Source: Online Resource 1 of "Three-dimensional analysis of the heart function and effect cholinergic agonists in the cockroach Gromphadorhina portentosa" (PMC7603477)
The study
The authors combine video microscopy with an isotonic (mechanical) transducer to follow the heart of adult male hissing cockroaches in three dimensions, and test cholinergic drugs on it. The preparation is semi-isolated: head, legs, ventral surface and viscera are removed and the heart is kept in physiological saline.

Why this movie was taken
It is the basic recording of the method, with no drug mentioned. Right panel: video through a stereomicroscope, ventral view, of the intracardiac valve region in the third abdominal segment; no dye or fluorescent marker. According to the matching figure, anterior is right and posterior left. The transducer's sensor rests on the heart. Left panel: smoothed transducer trace of dorsal-ventral (z) movement, time in seconds on the horizontal axis; by the authors' convention, the signal rises as the heart opens and falls as it contracts. The software clock runs from 1.49 to 40.2 s. No scale bar in the movie.

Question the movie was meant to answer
How do the intracardiac valve and the heart walls move during the heartbeat, and how does this relate to the transducer signal?

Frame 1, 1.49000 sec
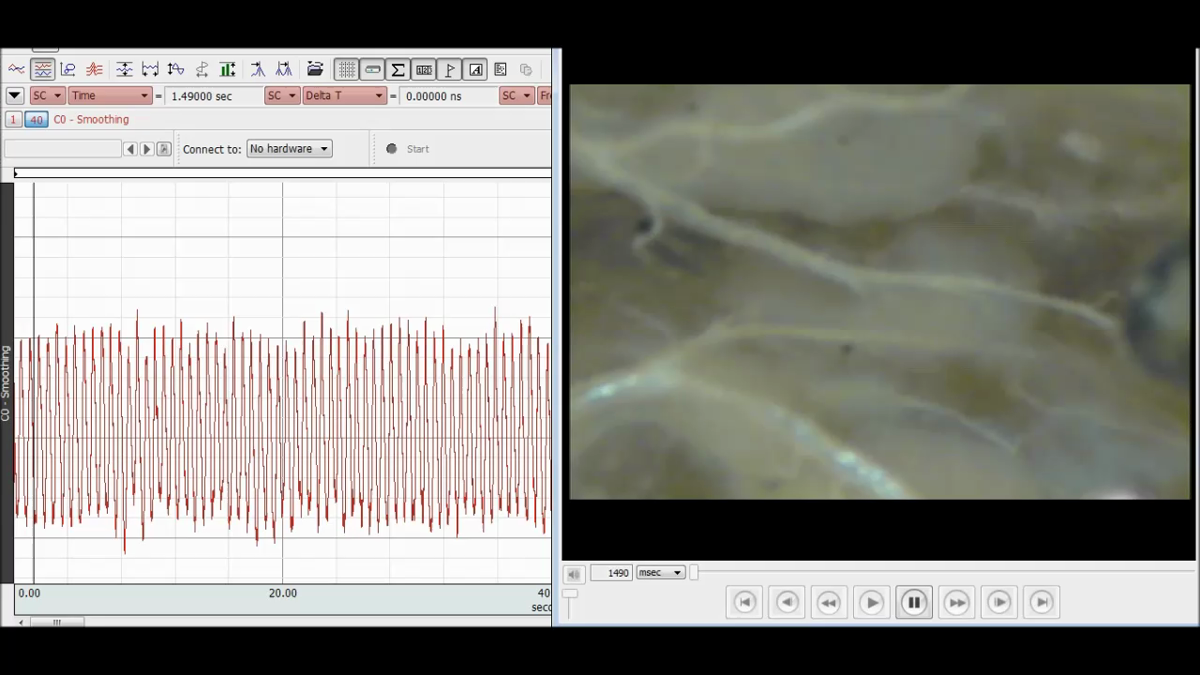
The heart is the cockroach's dorsal vessel, a muscular tube seen here from below in an abdomen opened and emptied. In insects generally, its wall contracts to drive hemolymph forward. As it relaxes, elastic suspension and the alary muscles help reopen it, and hemolymph enters through paired ostia. Intracardiac flaps are thought to limit backflow between chambers. With the head and ventral body removed, the rhythm must come from the heart and whatever local cardiac nerves remain. The recording asks how valve and side-wall movements in the image plane match the dorsal-ventral movement felt by the sensor, probably the round, dark-rimmed object at the anterior edge.

The tissue lies along the body axis as pale, translucent sheets. The branching strands across it are probably mostly tracheae, their silvery sheen in places fitting air-filled tubes. A pale lobe with a rounded anterior edge lies behind two long strands, between and beyond them, with a dark gap between it and the sensor. It could be valve-bearing tissue, but separate flaps cannot be outlined in this still.

The preparation is beating regularly: the trace, already displayed for the whole recording, shows continuous cycles at about 1.5 per second, with modest beat-to-beat variation in amplitude and no pause. The cursor at 1.49 s lies just before a trough, which by the authors' convention would put the heart near full contraction. One frame cannot confirm that the picture and cursor are exactly in step.

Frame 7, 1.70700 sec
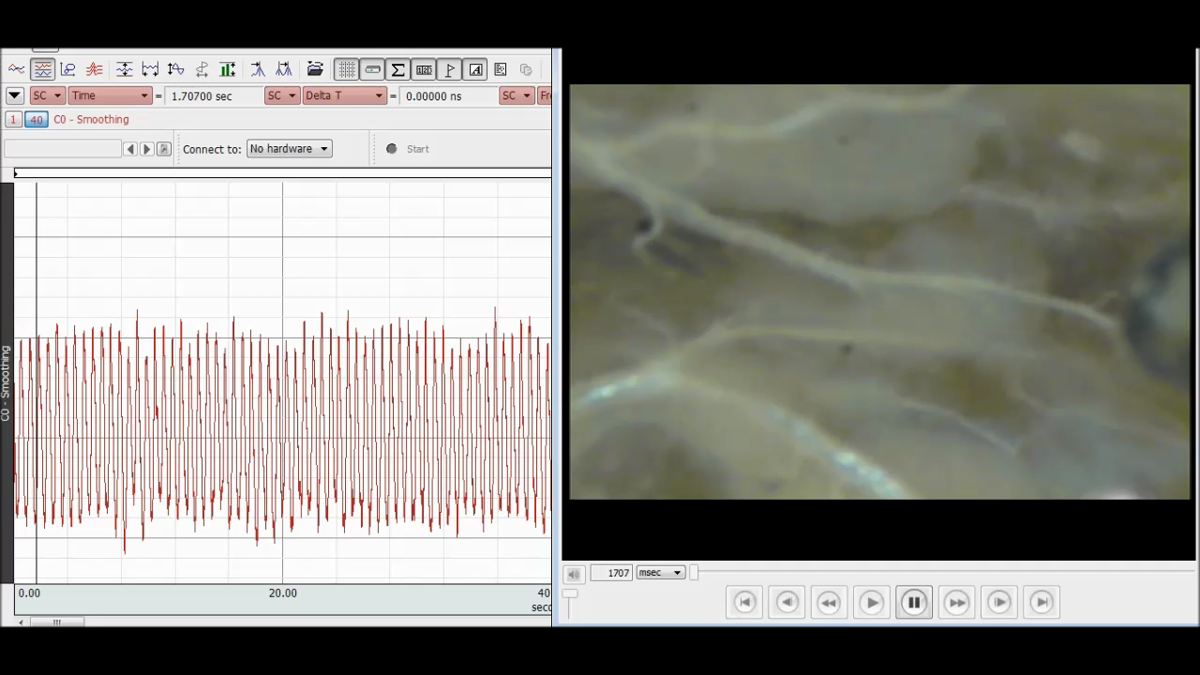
The heart is probably just beginning to reopen, and the first thing to move is the pale lobe between and beyond the two long strands. Its rounded anterior edge creeps toward the sensor as a narrow crescent of pale tissue, so the dark gap in front of it gets smaller, while the pale tissue at its posterior end thins very slightly. The strands and silvery trachea have scarcely moved, so this is local to the lobe and not a drift of the preparation.

The picture only starts to change at about 1.6 s on the clock, so this is less than a tenth of a second of movement, a small part of a 0.65 s cycle. The trace has a trough near 1.6 s and is rising at the cursor, which by the authors' convention means the heart is opening. A lobe that bulges forward as the vessel starts to fill would fit closed valve tissue pressed from behind by hemolymph, but this is a guess: a wall fold or a movement in depth could look the same, and no free flap edge is visible.

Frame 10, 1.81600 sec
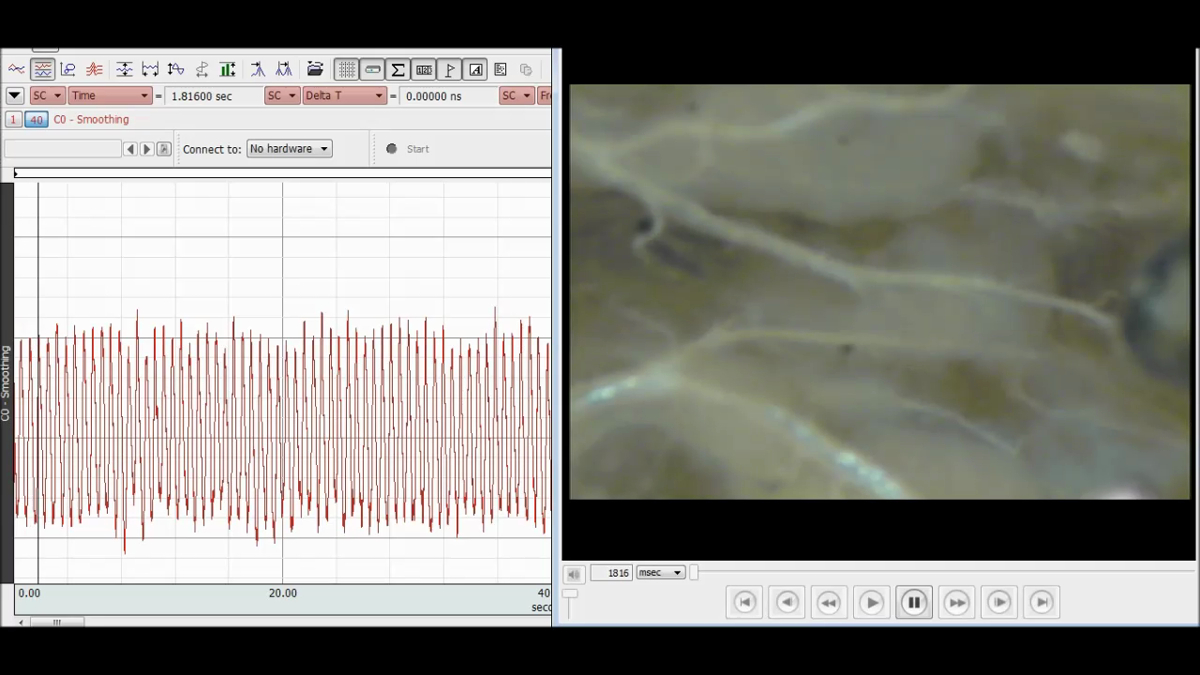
The heart is opening: its two long strands now move apart, the first real change in width. Both strands shift outward, the lower one more than the upper, and the gap between them grows by about a tenth in 0.11 s. The silvery trachea outside them hardly moves yet. The pale lobe's anterior edge advances slightly further and stands out more clearly, while its posterior end thins and lets the darker space behind it show.

The trace is on a rising limb here, with its next crest near 1.9 s, so by the authors' convention the dorsal-ventral axis is opening too. Sideways and dorsal-ventral expansion therefore appear to go together, as expected for a tube that is relaxing and being drawn open by elastic suspension, possibly with alary muscle help. The strands are only a proxy for the heart wall, and part of their parting could come from tilt or movement in depth. The lobe is probably still closed valve tissue being carried or pushed forward; no separate flap swings.

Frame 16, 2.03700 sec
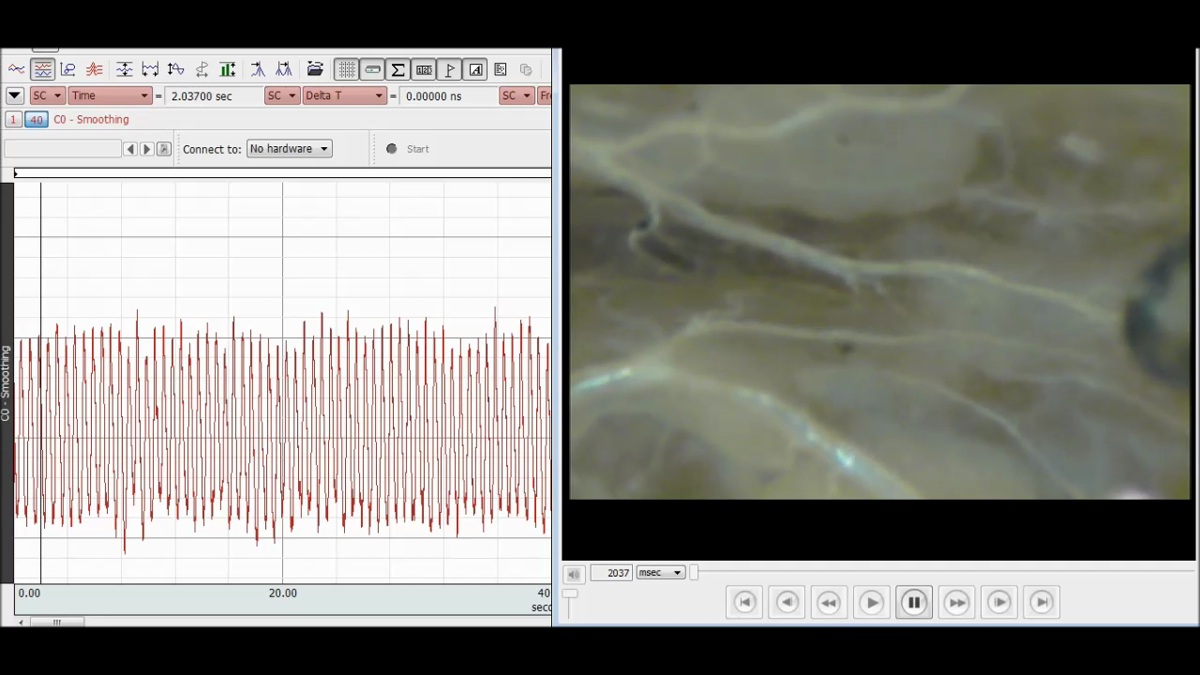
The heart reaches its widest and then begins to contract, and at that turning point the pale lobe flips toward the sensor. Within less than 0.1 s the pale tissue leaves the posterior space, which becomes dark, and fills the gap in front of the sensor. The two long strands are farthest apart at the flip and have already begun to close again by now, so comparing only the first and last frames hides a full widening and the start of a narrowing.

The trace crests near 1.9 s, when the flip happens, and falls afterward. By the authors' convention the heart therefore changes from opening to contracting at this moment in the dorsal-ventral direction as well. The simplest reading is that rising pressure behind the valve drives hemolymph forward and throws the valve tissue open toward the head, uncovering the lumen behind it. The speed fits a passive flap carried by flow better than a slow shortening of wall muscle, but neither flow nor pressure is seen. Fine side branches on the strands emerge in the uncovered space, and the lateral strand sharpens, so some movement in depth accompanies the change. Separate flaps remain indistinct.

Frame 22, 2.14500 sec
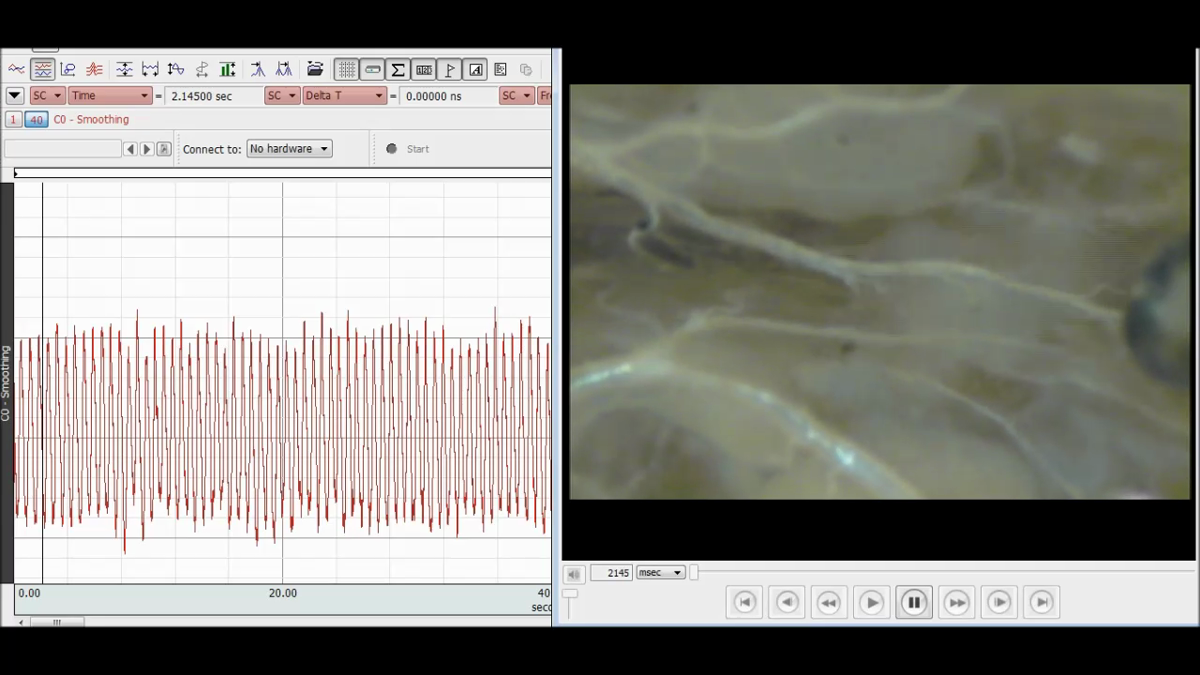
The heart is contracting: the two long strands draw together by more than a tenth within this interval, continuing the narrowing that began at the flip. The squeeze is uneven. The lower strand, the silvery trachea and the lateral strand beside it move strongly toward the upper strand, while the upper strand moves only a little toward them. Much of the tissue is also tugged slightly backward, away from the sensor, so the wall shortens or is pulled lengthwise as it narrows.

Throughout the squeeze the pale lobe stays forward and the dark posterior space stays open, with only slight lightening there. The trace is falling toward a trough near 2.3 s, the authors' sign of contraction. Valve tissue held forward while the tube narrows fits an open valve during ejection, with hemolymph keeping it there, although flow is not seen. Tilt or movement in depth could exaggerate the narrowing, but three signs now agree: strands closing, trace falling and valve tissue forward. If this reading is right, the lobe should return as the strands begin to part again.

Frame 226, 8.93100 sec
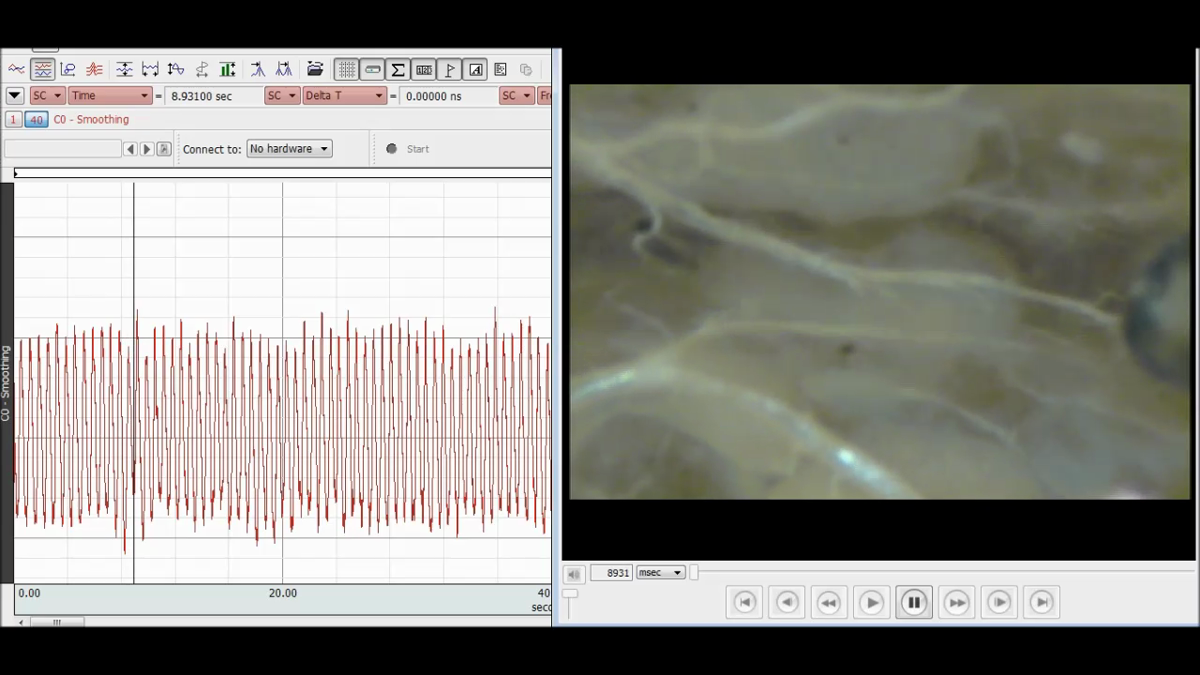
The heart is still beating in the same way about ten cycles later, and the movement seen earlier proves to be a repeating stroke. In each roughly 0.65 s beat, pale tissue jumps toward the sensor in less than 0.1 s when the strands are farthest apart. It stays forward for about 0.3 s while they close by roughly a fifth, then snaps back just as quickly when they are closest. The strands part again over the next 0.3 s or so, and the rounded front of the lobe creeps forward. The heart is now early in this reopening, with the lobe back over the posterior space and the gap near the sensor clear.

The trace keeps step: crests fall at the forward jump and troughs at the return, within about a tenth of a second. So side-to-side and dorsal-ventral opening coincide, and the pale tissue, probably the valve, is forward during contraction and back during refilling.

The trace's deepest dip, near 8.2–8.3 s, falls at one of these returns, but the strands close no further in that beat than in others. A stronger dorsal-ventral contraction or a change in sensor contact is possible. Separate flaps remain indistinct.

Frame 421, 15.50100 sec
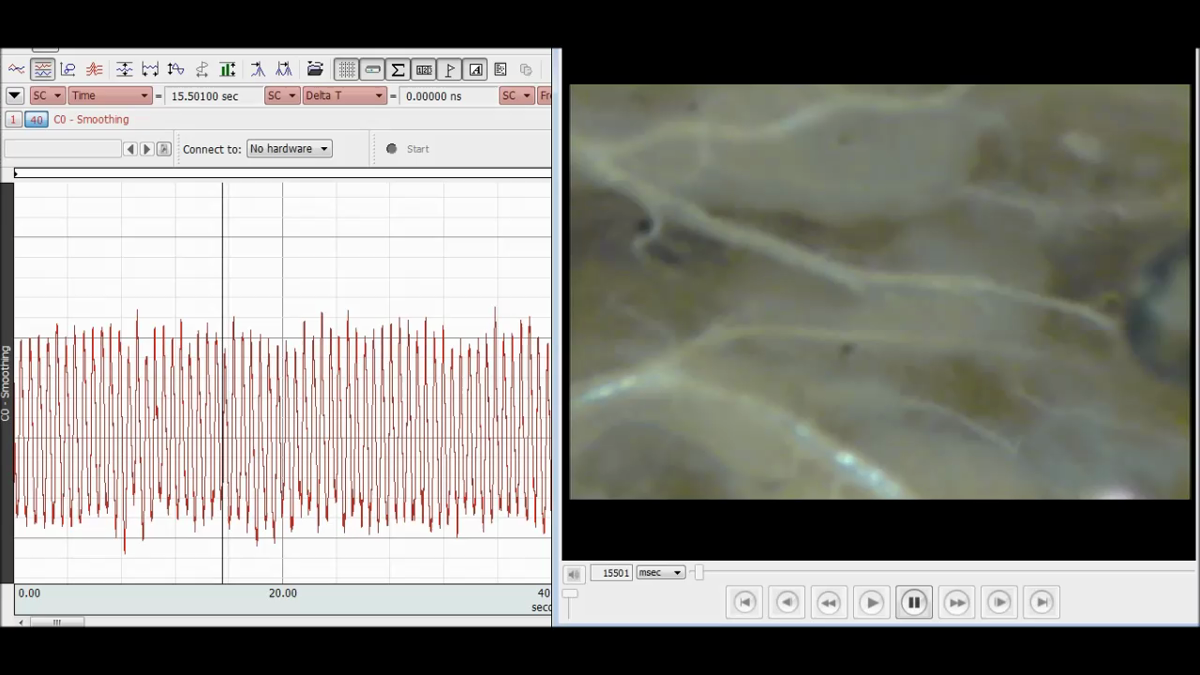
The heart keeps the same rhythm and stroke after about ten more beats, so the preparation is stable. Its strands, silvery trachea and pale sheets swing about the same mean positions as at 8.9 s, and the strands open and close by about as much. The deep dip near 8.3 s did not start a lasting change: later cycles in the trace return to about their usual range.

In the latest beat, pale tissue flipped forward at about 15.05 s, when the strands were farthest apart, and stayed forward for about a quarter of a second while they closed by about a fifth. It was back over the posterior space by about 15.3 s. The strands are now beginning to part again, and the silvery trachea has been carried outward with the lower strand.

The forward position thus again belongs to contraction and the backward position to refilling. That is the order expected of an intracardiac valve: in the fly heart, for example, valve cells seal the lumen in diastole and open it in systole (PMC11925464). Here the pale tissue is only probably the valve, since separate flaps remain unresolved.

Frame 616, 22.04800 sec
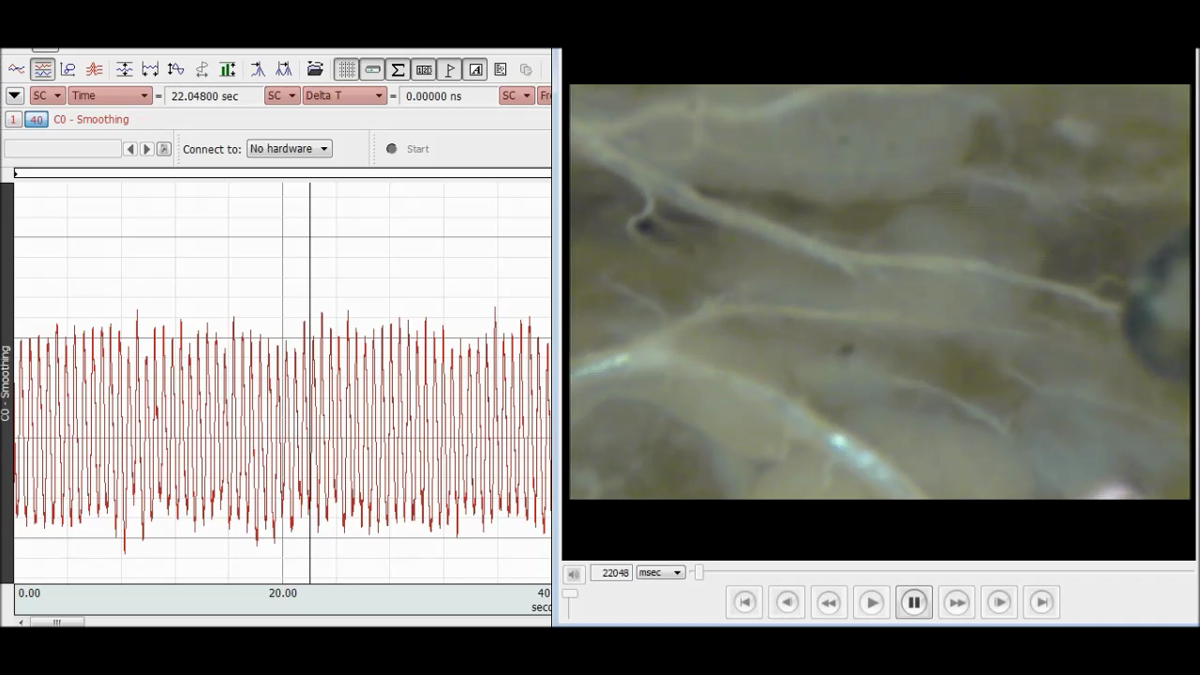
The heart keeps the same stroke about ten beats later, but the whole tissue bed has shifted sideways under the sensor. Both long strands, the silvery trachea and the neighboring pale sheets are displaced together, toward the upper strand's side and slightly backward, by about a quarter of the distance between the strands. The sensor hardly follows, so this is the preparation moving and not the heart narrowing. The shift begins near 18 s, is largest over the first two seconds or so and is now slowing.

A slow contraction of residual body-wall or alary muscle, or slippage of the dissected body wall, could each do this. The trace runs slightly low from about 18 to 20.5 s, with lower crests and some deeper troughs, then recovers while the tissue is still displaced. The change in sensor contact as the tissue moved may explain that, but the link is unproven.

In the latest beat the posterior space opened by about 21.65 s, stayed open until about 21.85 s and was covered again by 21.95 s, about the same timing as before, so the displaced heart still cycles normally. It is now just beginning to reopen, with the strands close together. Separate valve flaps remain unresolved.

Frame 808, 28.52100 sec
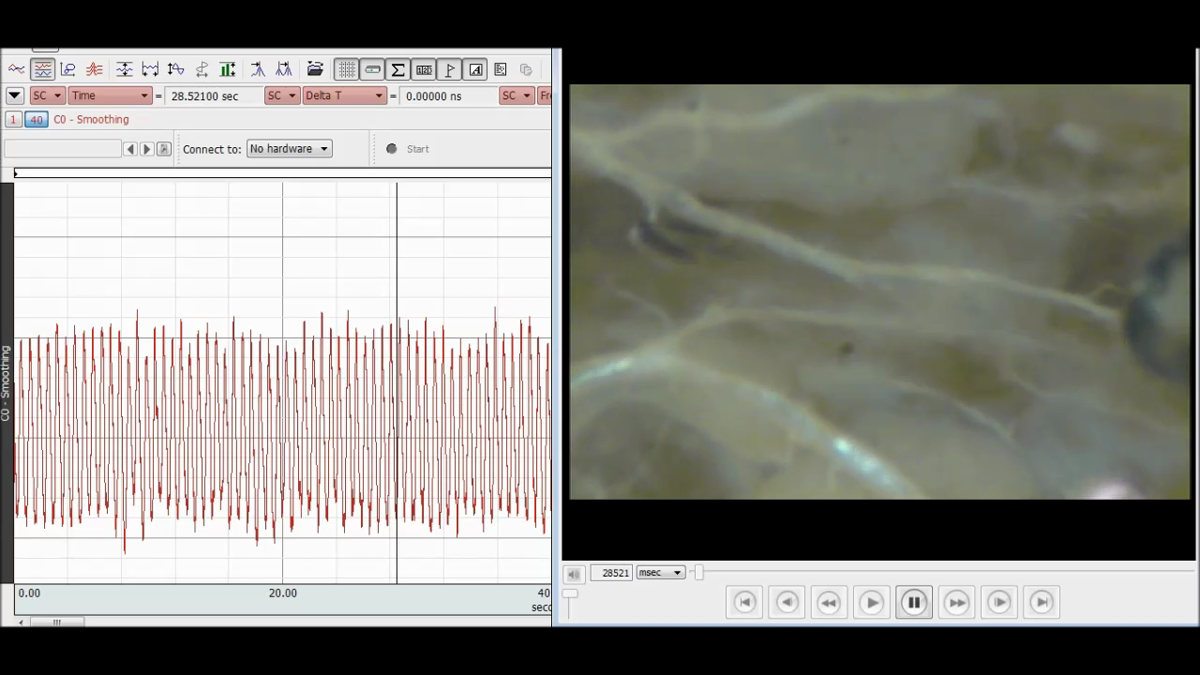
The heart keeps the same rhythm and stroke about ten beats later, while the sideways offset of the tissue bed has partly undone itself. The shift crept a little further until about 25 s. From about 26.3 s the strands, silvery trachea and pale sheets moved back together, and about half of the displacement has now gone. A displacement that develops and partly reverses within ten seconds fits a slow tension in residual body-wall or alary muscle better than simple settling, though slippage and recoil remain possible. The trace shows no lasting fall in amplitude through this, so the beat itself was not disturbed.

In the latest beat the strands parted quickly and were farthest apart at about 28.05 s. Pale tissue flipped forward just afterward, stayed forward until about 28.3 s while the strands closed by about a quarter, and was back by about 28.4 s. They have since started to part again. The silvery trachea was pulled inward and slightly backward during the closing, so each contraction also tugs tissue beside the heart.

This order, widening, forward flip, narrowing, return, is the same as at the start, so it does not depend on where the tissue lies under the sensor. Separate valve flaps still cannot be followed.

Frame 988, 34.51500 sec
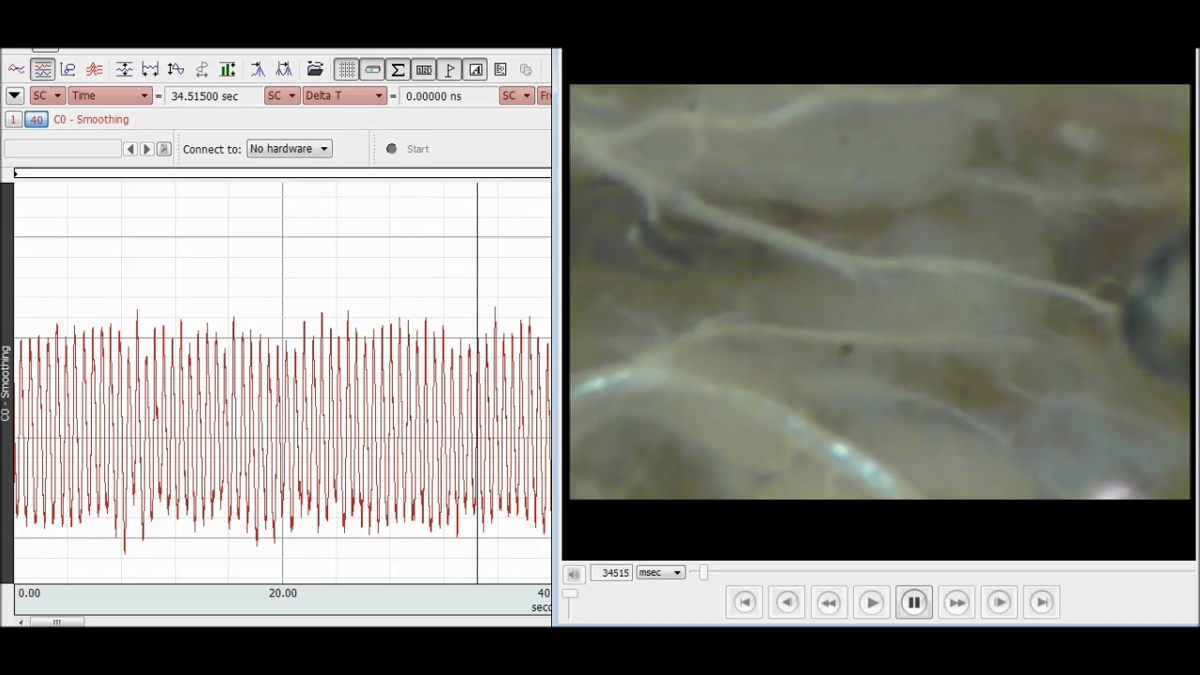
The heart keeps its rhythm and amplitude. The tissue bed has stayed nearly in place since about 30 s, so the partial return of the sideways shift is over and a smaller offset remains. The larger gap between the long strands than at 28.5 s reflects a later phase of the beat.

This cycle shows the order clearly. The strands are farthest apart near 33.8 s, draw closer while the pale tissue lies forward, as at 33.97 s, and are closest at 34.19 s when it has moved back. They then separate over about a quarter of a second until now, when they are again near their widest, while the rounded edge of the pale lobe creeps toward the sensor. The next forward flip should be imminent.

The trace agrees: it crests near 33.9 s, reaches a trough near 34.3 s and crests again near 34.6 s. So the forward flip marks the start of contraction and the backward return the start of reopening. The spreading strands and creeping lobe look like refilling behind closed valve tissue, helped by elastic or perhaps alary-muscle pull. Tilting or depth movement could mimic part of the strand movement, and no separate valve flaps are visible.

